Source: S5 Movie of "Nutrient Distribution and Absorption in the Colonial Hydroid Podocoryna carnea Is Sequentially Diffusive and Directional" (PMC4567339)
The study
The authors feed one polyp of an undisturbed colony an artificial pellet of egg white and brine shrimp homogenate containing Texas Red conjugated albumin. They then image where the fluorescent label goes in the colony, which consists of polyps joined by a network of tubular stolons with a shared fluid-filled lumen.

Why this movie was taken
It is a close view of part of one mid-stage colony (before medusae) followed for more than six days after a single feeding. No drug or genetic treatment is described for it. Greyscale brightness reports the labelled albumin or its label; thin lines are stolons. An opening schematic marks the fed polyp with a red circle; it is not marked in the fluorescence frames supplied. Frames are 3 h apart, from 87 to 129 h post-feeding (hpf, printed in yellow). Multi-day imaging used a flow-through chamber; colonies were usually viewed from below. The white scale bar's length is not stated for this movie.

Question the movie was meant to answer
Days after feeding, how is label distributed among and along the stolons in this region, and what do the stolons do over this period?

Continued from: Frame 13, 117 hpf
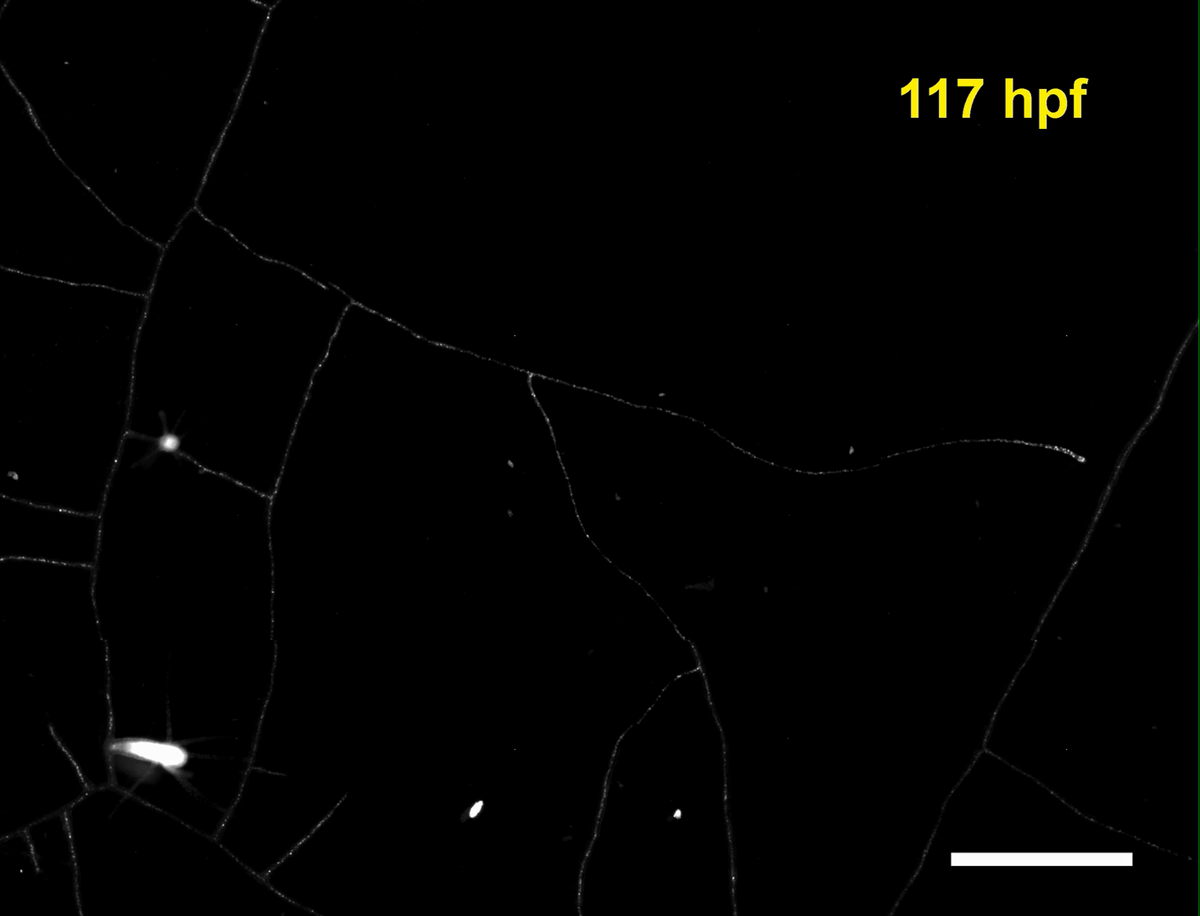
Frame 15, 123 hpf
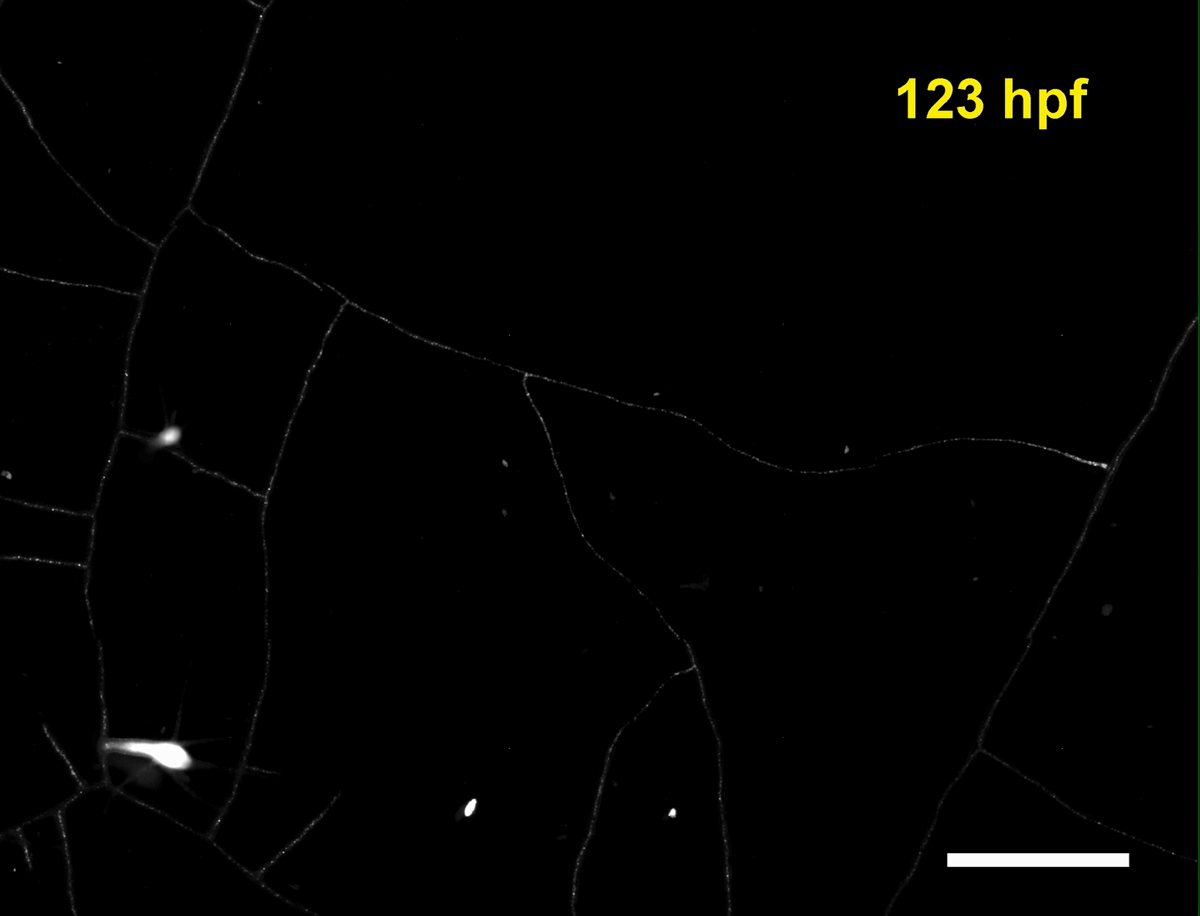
The leading stolon has reached its neighbour. It kept its steady pace, gaining about one-sixth of a scale bar in 6 h with no slowing at 3 h resolution, and its tip now abuts the other stolon's near side with no clear gap. In hydroids generally, contact can lead to fusion, when outer coverings are broken down and the tissues and lumens join. Here only contact is shown: strong label ends sharply at the junction, and the neighbour has neither brightened along its length nor put out an answering bump. The labelled terminal stretch remains concentrated and looks more continuous, perhaps because cells still moving forward are packing behind a blocked tip, or because of another passing change in tip shape.

The very bright polyp has lengthened by about a tenth, with a slimmer base and swollen head end, probably because muscles narrowed the base and displaced fluid toward the mouth. The end-on polyp is leaning again. The other free ends have not measurably grown, and the mature stolons keep their puncta.

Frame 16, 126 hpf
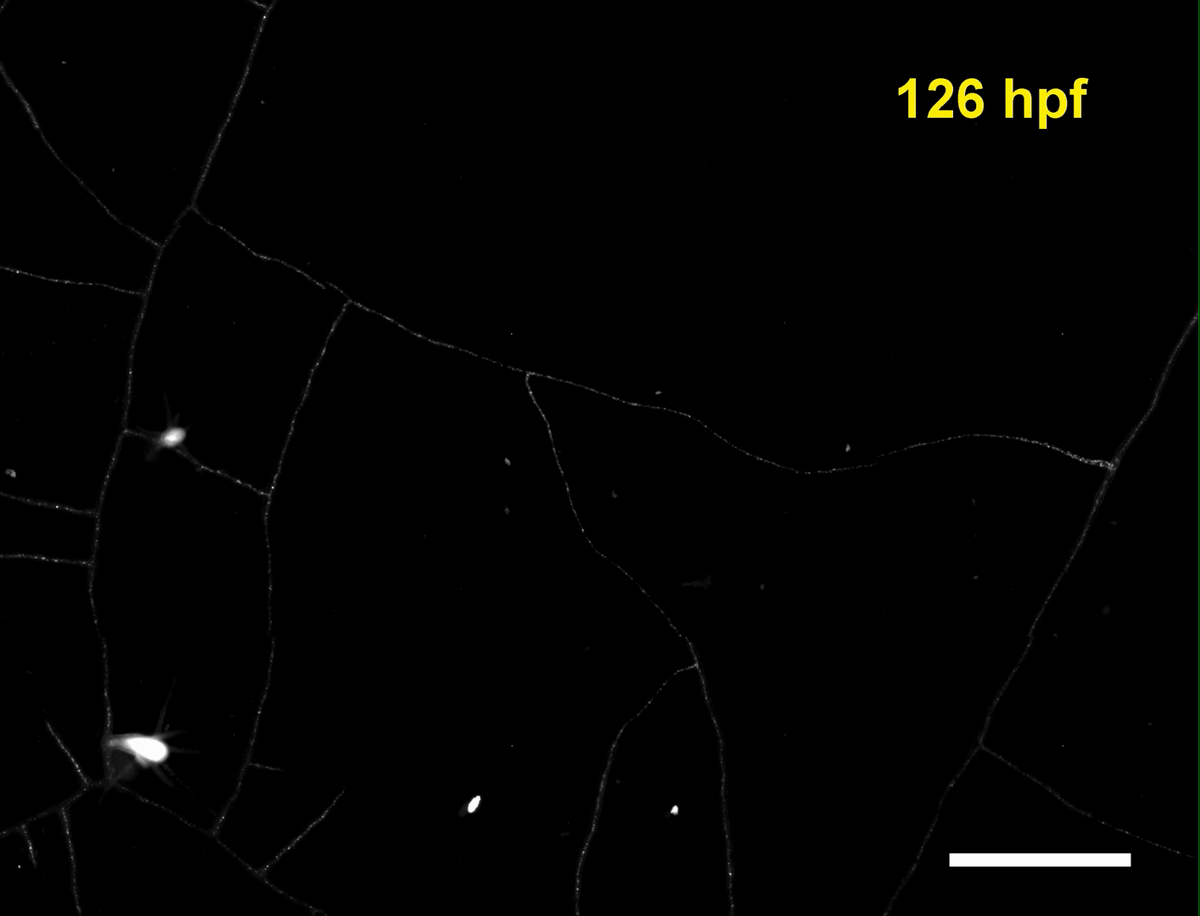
The leading stolon has stopped its steady advance now that it meets its neighbour: after more than a day of growth, its end has gained at most about 0.02-0.03 of a scale bar in 3 h and hasn't crossed to the far side. What has changed is the contact itself. The labelled tip has gone from a narrow, intense streak to a wider, grainier end pressed into the neighbour's near wall, and a small labelled cluster now lies just inside the neighbour beside the junction. That fits tip cells spreading against the other stolon as the end flattens and begins to join, and it weakens the earlier idea of cells packing behind a blocked tip. The cluster could be cells entering from the tip or puncta the neighbour already held. Fusion remains unproven, because no continuous lumen is resolved and label has not spread along the neighbour away from the contact.

The very bright polyp has shortened by about a third and become stouter, with its tentacles still spread, so its muscles have reversed the earlier stretch. Such contractions can drive fluid into stolons, but no flow is visible here. The end-on polyp is slightly rounder, probably leaning less. The other free ends have not measurably grown, and the mature stolons keep their puncta.

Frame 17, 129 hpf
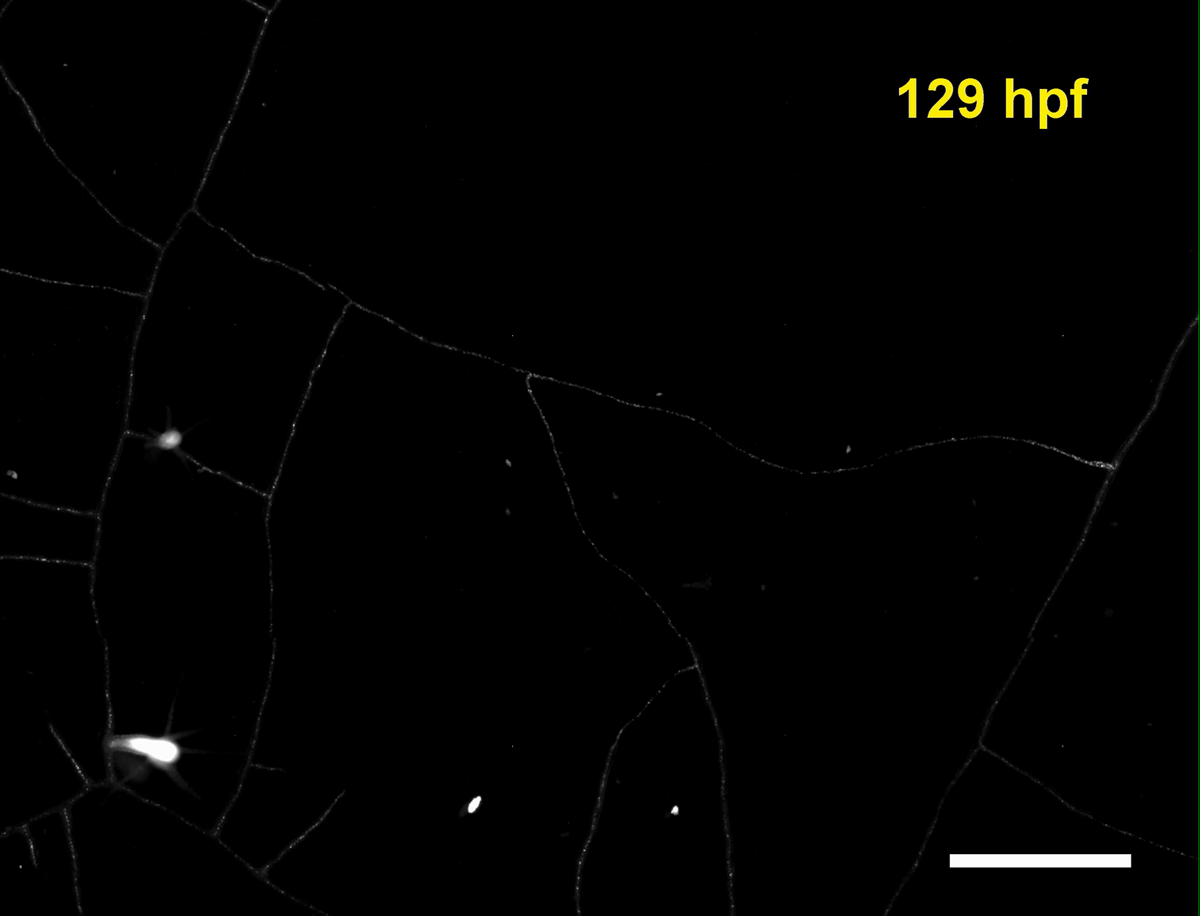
The leading stolon remains halted against its neighbour, now 6 h after contact was first seen, so this is a sustained arrest rather than a brief pause. Its end stays broad at the junction, with label along both margins, and has not returned to the narrow streak with which it arrived at 123 hpf. The small labelled cluster just inside the neighbour is still beside the contact. This persistence supports tip cells spread against, and perhaps joining, the other stolon over a single passing change of shape, although the label within the end has regathered into brighter patches. Fusion is likely, since *P. carnea* stolons fuse when a tip approaches another's flank (PMC4892489), but unproven here: no continuous lumen is resolved, and label has not spread along the neighbour away from the junction.

The very bright polyp has lengthened by nearly a fifth and slimmed, partly reversing its last contraction. It remains far brighter than the stolons more than five days after the meal. The end-on polyp looks rounder and dimmer, more likely from a change in tilt or focus than sudden label loss. The other free ends have not measurably grown, and the mature stolons keep their puncta, consistent with retention in lining cells.

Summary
A *Podocoryna* colony shares its meals: polyps capture food and, in hydroids generally, pump fluid through connected stolons whose lining cells take up nutrients. By 87 hpf, labelled albumin or its label had already spread throughout this network and into an unfed polyp. Mature stolons kept it as puncta to 129 hpf, slowly dimming; along the best-resolved tube their pattern largely held between 3 h frames, as expected of label inside lining cells. The fed polyp, marked in the opening schematic, stayed far brighter than any stolon and repeatedly changed length, so it was still active, although pumping and flow were not resolved.

Growth was confined to one free stolon. Its tip advanced slowly at first, then steadily at about 0.03 scale bar per hour, gaining a little over one bar in all, with concentrated label usually at its end. Matched to a companion overview of the same colony, the bar is close to 1 mm, so the tip grew about 30 µm/h, within the range reported for intact *P. carnea* colonies (PMC4659590). The tip opened and narrowed more than once (wide at 87, 99 and 111 hpf), turned toward a neighbour by 117 hpf, abutted it by 123 hpf and remained halted, broad-ended, through 129 hpf. Contact and arrest are clear; fusion of the lumens is likely but unproven.

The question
The movie answers partly. Label is spread along all visible stolons but unevenly: sparse puncta in mature tubes, a stronger concentration at the one growing tip, and far more in the fed polyp (87–129 hpf). Meanwhile that stolon extends and meets its neighbour (87, 99, 108 and 123 hpf), then stops (129 hpf), while other free ends do not measurably grow. Label thus accompanies growth, but these frames cannot show that it fuels growth, or whether labelled cells move forward or the tip takes up label as it goes. They omit the initial spread, which the companion overview shows had reached these stolons by 24 hpf, and they show only one active tip. The fed polyp saturates the display, so how much label it lost cannot be read here.

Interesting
1. Label keeps pace with the growing tip. The terminal third of a bar carries nearly the same total from 99 to 120 hpf while the tip moves about 0.6 bar, leaving dimmer puncta behind. Labelled lining cells may migrate forward, or tip cells may keep absorbing circulating label. I'm confident of the association, not the mechanism. Photoconverting lining cells behind the tip would separate the two: converted cells should appear in the tip only if they migrate.

2. The stolon turns before contact and stops on arrival, and a labelled cluster then sits just inside the neighbour at the junction (126–129 hpf). It may sense its neighbour, but it had also curved without one close ahead. Arrest is clear; guidance is a low-confidence guess, and the cluster could be the neighbour's own. Tracking many tips near living stolons, empty stolon coverings and no target would test guidance; imaging a second dye crossing the junction would test fusion.

3. Mature stolons show a broader haze that appears abruptly at 111 hpf and persists to 129 hpf. Unattached debris brightens in the same step, so focus or exposure is the likeliest cause. The faint outer lines may be the chitinous covering, which autofluoresces in red in this species (PMC3743812); spread of digested label is possible but low-confidence. Fixed-exposure confocal sections with an outer-layer marker, alongside colonies fed unlabelled pellets, would distinguish these.

